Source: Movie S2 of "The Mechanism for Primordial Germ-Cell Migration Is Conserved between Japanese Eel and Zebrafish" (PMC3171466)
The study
The authors label primordial germ cells (PGCs, the embryonic precursors of eggs and sperm) in Japanese eel embryos, follow them during development, and transplant single eel PGCs into zebrafish embryos to compare PGC migration between the two distantly related fishes.

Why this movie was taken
To follow the behaviour of one transplanted eel PGC in a living zebrafish host. Donor eel eggs were injected with GFP-nos1 3'UTR mRNA, which is stabilised in PGCs and degraded in other cells, so green marks the eel PGC. One GFP-positive cell, taken from an eel embryo during somitogenesis, was placed in the blastoderm margin of a blastula-stage zebrafish. The host was later filmed in 3% methylcellulose at room temperature on an inverted microscope. Single panel; the grey background is probably transmitted light showing unlabelled host tissue. The printed clock runs from 0 to 1 h 51 min over 112 frames, about 1 min per frame (the methods state 2 min). Scale bar 25 µm. The host's exact stage and the filmed region are not given for this movie.

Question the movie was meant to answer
How does the eel PGC behave in the zebrafish embryo, in shape and position over time?

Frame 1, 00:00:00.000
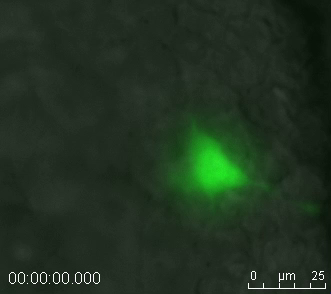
A single eel primordial germ cell sits among unlabelled zebrafish cells, and it keeps its GFP because the nos1 3'UTR protects the injected message in germ cells while somatic cells clear it. In zebrafish, PGCs are specified by inherited germ plasm, become motile during early development and crawl between somatic cells toward the gonadal region. Somatic cells supply the chemokine Cxcl12a, which PGCs read through Cxcr4b; actomyosin contraction drives cytoplasm into blebs that become the leading front, and polarised runs alternate with non-directed "tumbling" phases in which protrusions form all round; polarity and motility can arise even without the chemokine [PMC8260996]. The transplant asks whether an eel cell can use this machinery, and perhaps read the host's cues, in a distantly related embryo.

At the start the PGC is intact and strongly GFP-positive, so it has survived and retained its germ-cell label. It is not resting as a sphere: its body, roughly 20 µm across, is angular, drawn into a thin point at one corner and a tapering process toward the nearby tissue edge. A faint GFP patch lies about 15 µm beyond the tip of that process, and a very faint strand runs between them, so the patch is probably the process's far end rather than an unrelated fragment. This shape suggests active protrusion or attachment to neighbours, though squeezing between host cells could also produce it. One frame cannot reveal which end leads, or whether the cell is travelling.

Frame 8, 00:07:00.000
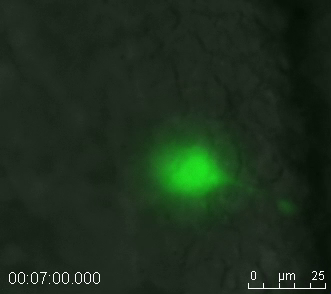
The eel PGC is remodelling its shape without clearly travelling. Within the first two minutes it withdraws the thin point at its corner, and by about 4 min it pushes a broad, dimmer lobe out on the side facing away from the tissue edge. By 7 min cytoplasm has filled that side, leaving a rounder body with one pointed end. A smooth lobe that swells within a minute or two fits bleb-like, pressure-driven protrusion, with actomyosin contraction probably pulling in the old corner, although the membrane and cortex are not labelled and part of the lobe lies out of focus.

The cell body shifts about 7 µm away from its starting place and the GFP patch about 8 µm with it. The outline of the tissue edge moves 5-9 µm the same way, but the host cells in focus beside the PGC move only about 3 µm. Host movement or drift therefore explains part of the shift, while body and patch move together as one unit. The process toward the edge persists as a thin, beaded strand pointing at the patch, which favours a tether or trailing remnant over an unrelated fragment. It may anchor the cell's rear.

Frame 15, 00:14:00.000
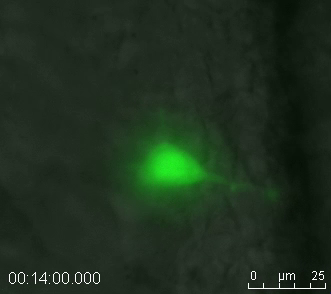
The eel PGC is still changing shape in place, extending and then losing a second process while staying tied to the same spot near the tissue edge. A dim, broad bulge spreads on its far side by 10 min. By 12 min a pointed spike about 10 µm long rises from that side, roughly parallel to the edge. Over the next two minutes the spike fades to a thread and its base rounds off, leaving a compact teardrop. The spike could be an exploratory protrusion, or a retraction fibre left as the bulge was pulled back by cortical actomyosin; drift out of focus could account for some of the fading.

The strand's wide base narrows as cytoplasm probably drains into the body, and by 14 min its beads run almost continuously to the GFP patch. This strengthens the case that the patch is the tether's far end. The body-to-patch distance stays near 33 µm while both shift with the host tissue, so the cell makes little net headway, perhaps because the tether holds it.

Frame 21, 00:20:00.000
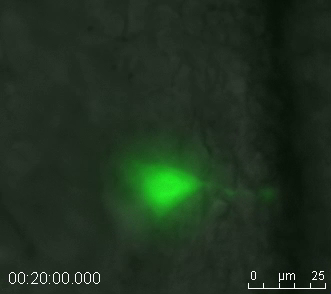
The eel PGC now extends a new process and shifts its body toward it, the first sign of displacement that the patch does not share. On the side opposite the earlier spike, a dim bulge at 15 min becomes a spike about 10 µm long by 16 min. Unlike the earlier spike, this one is not simply lost: it shortens and widens as GFP-filled cytoplasm occupies its base, becoming a corner of a triangular body by 20 min. Meanwhile the body moves 6-7 µm roughly parallel to the tissue edge, while the patch barely moves along it. Nearby host cells shift about 2 µm the same way, so roughly 4 µm is the cell's own. Actomyosin contraction may be pushing cytoplasm into the new front.

The body stays about 32-34 µm from the patch, so it seems to pivot around the tether. The strand's near segment fades between 16 and 18 min, through thinning, drainage or defocus, but by 20 min a faint line can again be followed from body to patch, so the tether is not severed. A faint new extension on the far side suggests that polarity remains unsettled.

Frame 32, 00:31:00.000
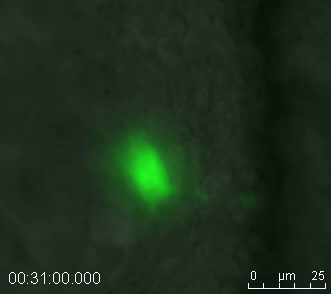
The eel PGC reverses its polarity and travels back along the tissue edge. The corner I took for a new front at 20 min proves short-lived and ends up at the rear, drawing out into a thin thread by 24 min. On the opposite side, the faint extension swells into a broad, dim lobe by 24-26 min. It lengthens, briefly forks at 27 min, then fills with cytoplasm as the body becomes an elongated block.

The body stays nearly in place while this lobe grows. It then advances about 7 µm in the last 5 min, roughly 1.5 µm/min, while the GFP patch does not follow. This order of front first, body second fits an actively crawling cell, with rear actomyosin contraction probably driving cytoplasm forward.

The tether's cone-shaped base is absorbed into the body by 31 min, leaving a gap before the remaining bead. The strand may have broken or become too thin to see. The cell remains about 33 µm from the patch, so release is not established.

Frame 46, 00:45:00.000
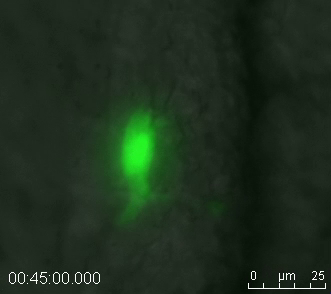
The eel PGC keeps the front-to-rear axis it set at 31 min and makes a fresh advance at the end of the interval. Until about 40 min it mostly probes. The front sharpens to a point, and at 38 min a small knob, about 5 µm across, pops out on a narrow neck and is gone within two minutes, as a bleb would be if it inflated and was then withdrawn. The rear thread lengthens, changes angle and vanishes by 40 min, and a short bulge appears on the rear flank away from the edge at 40-41 min.

From about 41 min the body moves forward, gaining 5-6 µm by 45 min, most of it in the last two minutes, behind a dim frontal lobe. The patch does not follow. Meanwhile the rear narrows into a kinked tail roughly 15 µm long. Rear contraction, or squeezing between host cells, could explain this. The tail tip reaches beyond the previous rear margin, so some cytoplasm probably also flowed backward, perhaps into a retained fibre.

A faint strand toward the GFP patch reappears at 36 min and again from the tail's kink, so the gap at 31 min was probably thinning or defocus rather than breakage.

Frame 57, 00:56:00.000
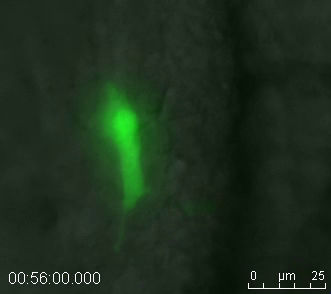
The eel PGC stretches strongly along its axis: its front and main cytoplasmic mass advance while its rear stays held. From 47 to 52 min the front mostly probes, raising a thin spike at 49 min that gives way to a broad, dim lobe, while the brightest, probably thickest, region creeps about 4 µm forward. It then moves another 4-5 µm between 52 and 56 min, roughly 1 µm/min, and ends up just behind the pointed front. The sideways shift matches that of the host edge and GFP patch, but this forward movement does not. Actomyosin contraction behind the front may be driving it, though squeezing between host cells could also thin the body, which is now about 38 µm long and 7 µm wide at its rear.

The rear corner hardly moves along the edge and keeps a spur facing the patch, consistent with adhesion there. Behind it the tail pinches into a thread whose terminal swelling at 54 min largely disappears by 56 min, through drainage or defocus. The brightest part of the body is now about 38 µm from the patch, up from about 30 µm at 45 min, so the suspected tether does not fix that distance.

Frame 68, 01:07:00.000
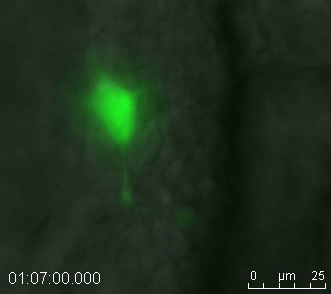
The eel PGC completes the movement begun in the last interval: its held rear empties and the cytoplasm gathers behind the front. From 56 to about 62 min the brightest region stays almost in place while the broad rear narrows to a wedge and then a neck, so this phase is mainly rear withdrawal. As the neck thins to a thread between 62 and 64 min, the main mass advances about 4 µm, and it adds 1-2 µm by 67 min. Rear actomyosin contraction probably drives this.

A small foot remains where the rear corner was, almost fixed relative to the GFP patch, which supports local adhesion, with the thread acting as a retraction fibre. Faint signal lies between foot and patch, so the patch may be an older foot left the same way.

The front forks by 62 min. The edge-facing branch thins to a spike and largely shrinks, while the other broadens and fills, suggesting that one protrusion wins. The body is now about 42 µm from the patch.

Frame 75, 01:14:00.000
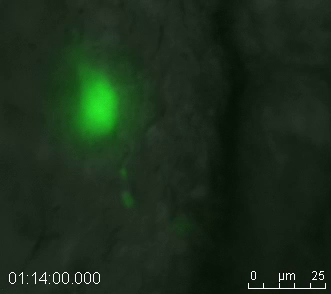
The eel PGC finishes clearing its rear and slides away from the tissue edge, while the thread to its foot thins almost to nothing. The small edge-facing spike disappears by 69 min while the opposite front extends a dim, tapering process, longest near 70 min, so the cell seems to settle on one front.

The rear stays pointed into the thread until about 70 min, then turns blunt by 72-73 min, leaving a compact oval body. Loss of tension on a retraction fibre would produce this, with cortical contraction rounding the cell. The thread meanwhile thins and breaks into beads, probably by pearling of a drained membrane tube. By 74 min one bead and the foot remain in view, with a gap of about 10 µm to the body. Whether the thread has parted cannot be told, because a drained tube may hold too little GFP to see and the cell also blurs, perhaps as it moves in depth.

The body shifts about 6 µm, mostly away from the edge, while the foot barely moves, so general tissue drift does not explain it. The body is now about 47 µm from the patch.

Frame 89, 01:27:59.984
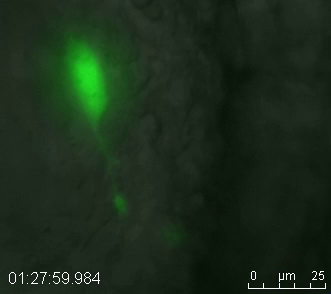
The eel PGC goes through another complete crawl cycle, and it is still tied to its old foot. At 1:15 a stub pushes out of the blunt rear along the thread's line, and by 1:16 a GFP-filled neck spans to the foot. Either cytoplasm flowed back into a drained but intact thread, or the rear briefly extended a new process along the same path. By 1:17 the neck has emptied again into forked strands, and the foot puts out a short side branch that fades by about 1:21.

Until 1:19 the body stays nearly in place while a dim, tapering process widens into a lobe at the front. By 1:21 cytoplasm has filled that lobe and stretched the cell while its rear holds; by 1:23 the rear follows. The body thus moves about 9 µm in 4 min, roughly 2 µm/min, and its brightest part reaches about 3 µm/min. It then largely pauses before a smaller advance by 1:28. Rear actomyosin contraction probably drives the filling.

The thread is curled at 1:19 but straight by 1:21, as though slack was pulled taut while the rear sharpened, and it can be followed all the way to the foot from then on. The foot shifts a few micrometres toward the cell and partly back, suggesting compliant adhesion. The body, now about 58 µm from the patch, keeps its direction.

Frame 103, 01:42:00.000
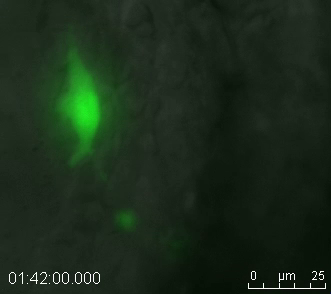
The eel PGC reverses its polarity again: its former rear becomes the advancing side, ending the run away from the foot. Until about 1:32 the rear still closes up behind a front that no longer advances, so the cell becomes compact and its body gains another 3-4 µm, reaching its greatest distance, about 46 µm from the foot and 61 µm from the patch. The thread to the foot stays straight. By 1:35 the thread shows gaps and the rear puts out a short hook, and by 1:37 a broad, dim lobe has formed there. Cytoplasm fills this lobe by 1:40, and the body moves 5-6 µm toward the foot in 5 min, while the foot and host tissue shift much less. Lobe first and body second again fits crawling, probably powered by actomyosin contraction.

A short strand leaves the new front toward the foot, and a very faint line still reaches the foot at 1:41. By 1:42, however, a new process bends away from that line, so recoil along the tether explains the reversal poorly. The old front persists as a long taper, and a bulge appears on one flank, so polarity may not be settled. The foot rounds up, consistent with lost tension or defocus. Body-to-patch distance falls to about 53 µm.

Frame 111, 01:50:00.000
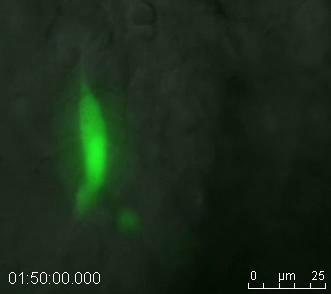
The eel PGC commits to its reversed direction and runs back toward one side of its old foot, at least as fast as in its best earlier run. Until 1:46 polarity is still being sorted out: the new front's splayed process shortens to a blunt stub by 1:45, while the old front stretches into a long taper with a faint swelling at its tip. By 1:47 a dim lobe balloons from the new front on a narrow neck, as a bleb would, and cytoplasm fills it by 1:49. The brightest region then advances about 9 µm in 3 min, roughly 3 µm/min, while the foot hardly moves.

The flank bulge disappears and the old front withdraws to a fine thread, so one front now dominates, probably with actomyosin contraction at the new rear. The slender body, 7-9 µm wide, may also reflect squeezing between host cells.

A short strand beside the front still points at the foot until about 1:48, with a gap between them. By 1:50 another dim lobe curves away from the foot, its tip nearly level with the foot but not beyond it, and no strand visibly joins them. Heading to one side of the foot, rather than straight back to it, further argues against recoil. The body is now about 42 µm from the fading patch, so much of its outward gain has been undone.

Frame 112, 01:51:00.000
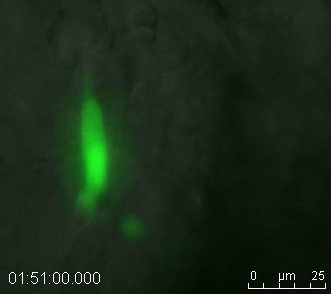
The eel PGC draws in its rear while its front pauses, the withdrawal half of the crawl cycle. Its trailing end shortens by about 5 µm and turns from a sharp point into a blunt cap drawn out into a fine thread, probably a retraction fibre left as rear actomyosin contraction pushes cytoplasm forward. The brightest region advances about 3 µm, but the foot shifts 2-2.5 µm partly the same way, more than the nearby host cells, so the true headway may be smaller. The leading lobe stays dim and bent, its tip swings slightly toward the foot's side without lengthening, and cytoplasm has not yet filled it.

Over the movie, this eel cell repeatedly swells a lobe, fills it and withdraws its rear inside zebrafish tissue, at up to about 3 µm/min, with pauses and at least two reversals. The motility machinery therefore works in a foreign host. One cell with reversing direction does not show whether it reads host Cxcl12a, and bleb-driven movement remains an inference from shape.

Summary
The eel PGC keeps GFP because the nos1 3'UTR protects the message in germ cells. It crawls in cycles: a dim lobe swells, cytoplasm fills it, and the rear follows, drawing out thin threads. From other work, actomyosin contraction and blebbing probably power this [PMC8260996], but neither was labelled.

Until 20 min the angular cell mostly changes shape, staying about 33 µm from a GFP patch to which a thin strand links it, as both drift with the host. By 31 min it reverses and makes its first convincing advance. After a further advance from about 41 min it elongates to nearly 40 µm at 56 min while its rear holds. From 56 to 64 min the rear narrows to a thread, leaving a GFP-filled foot. Further cycles carry it about 61 µm from the patch by 1:32. It reverses again at 1:35-1:42 and moves at about 3 µm/min from 1:47 to 1:50. At 1:51 its leading lobe lies beside the foot but has not passed it, and the body is about 41 µm from the patch.

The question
The movie answers partly. It shows clearly that this eel PGC changes shape and moves within zebrafish tissue, alternating compact and elongated forms, with pauses and at least two reversals. The best evidence is 27-31, 41-45, 52-56, 62-64, 1:19-1:23 and 1:47-1:50, when lobes fill or the rear follows while the foot or patch moves much less. Comparing 0:00, 0:56 and 1:32 shows the outward travel; 1:32 and 1:51 show the return. Host drift contaminates absolute position, and movement in depth is unmeasured. Because the region, the host's stage and the gonad's position are unknown, the movie cannot show homing or response to Cxcl12a. It is also one cell with no labelled host PGC beside it; in a companion movie of the study another eel PGC stays within a row of labelled zebrafish PGCs, which bears on guidance better than this one does.

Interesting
1. The foot left at 62-67 min keeps GFP, stays nearly fixed as the body moves away, and looks rounder by 1:51. It could be an adhesion site or a shed cytoplasmic fragment; the earlier patch may be similar. The link looked broken at 74 min, yet signal bridged it again two minutes later, and a very faint line was still present at 1:41. I am fairly sure the foot came from the cell, but unsure it detached. Membrane labelling, 3D imaging and repeated bleaching of the body would test continuity.

2. The cell runs both ways roughly parallel to the tissue edge, and narrows to about 7-9 µm. Host tissue may offer a track that guides direction without setting which end leads. My confidence is low to moderate. Labelled host membranes and matrix, and runs in hosts lacking Cxcl12a, would separate guidance by structure from chemokine.

3. Old fronts often become rear threads or tapers, as at 20-24 min and 1:42-1:50, suggesting easily reversed polarity. Zebrafish PGCs also lose and regain polarity repeatedly, and can polarise in any direction without a cue [PMC8260996], so the reversals need no external signal. I am confident of the shape switch, less of its cause. Actin, myosin and membrane reporters in many cells could show whether contractility switches ends before each reversal.

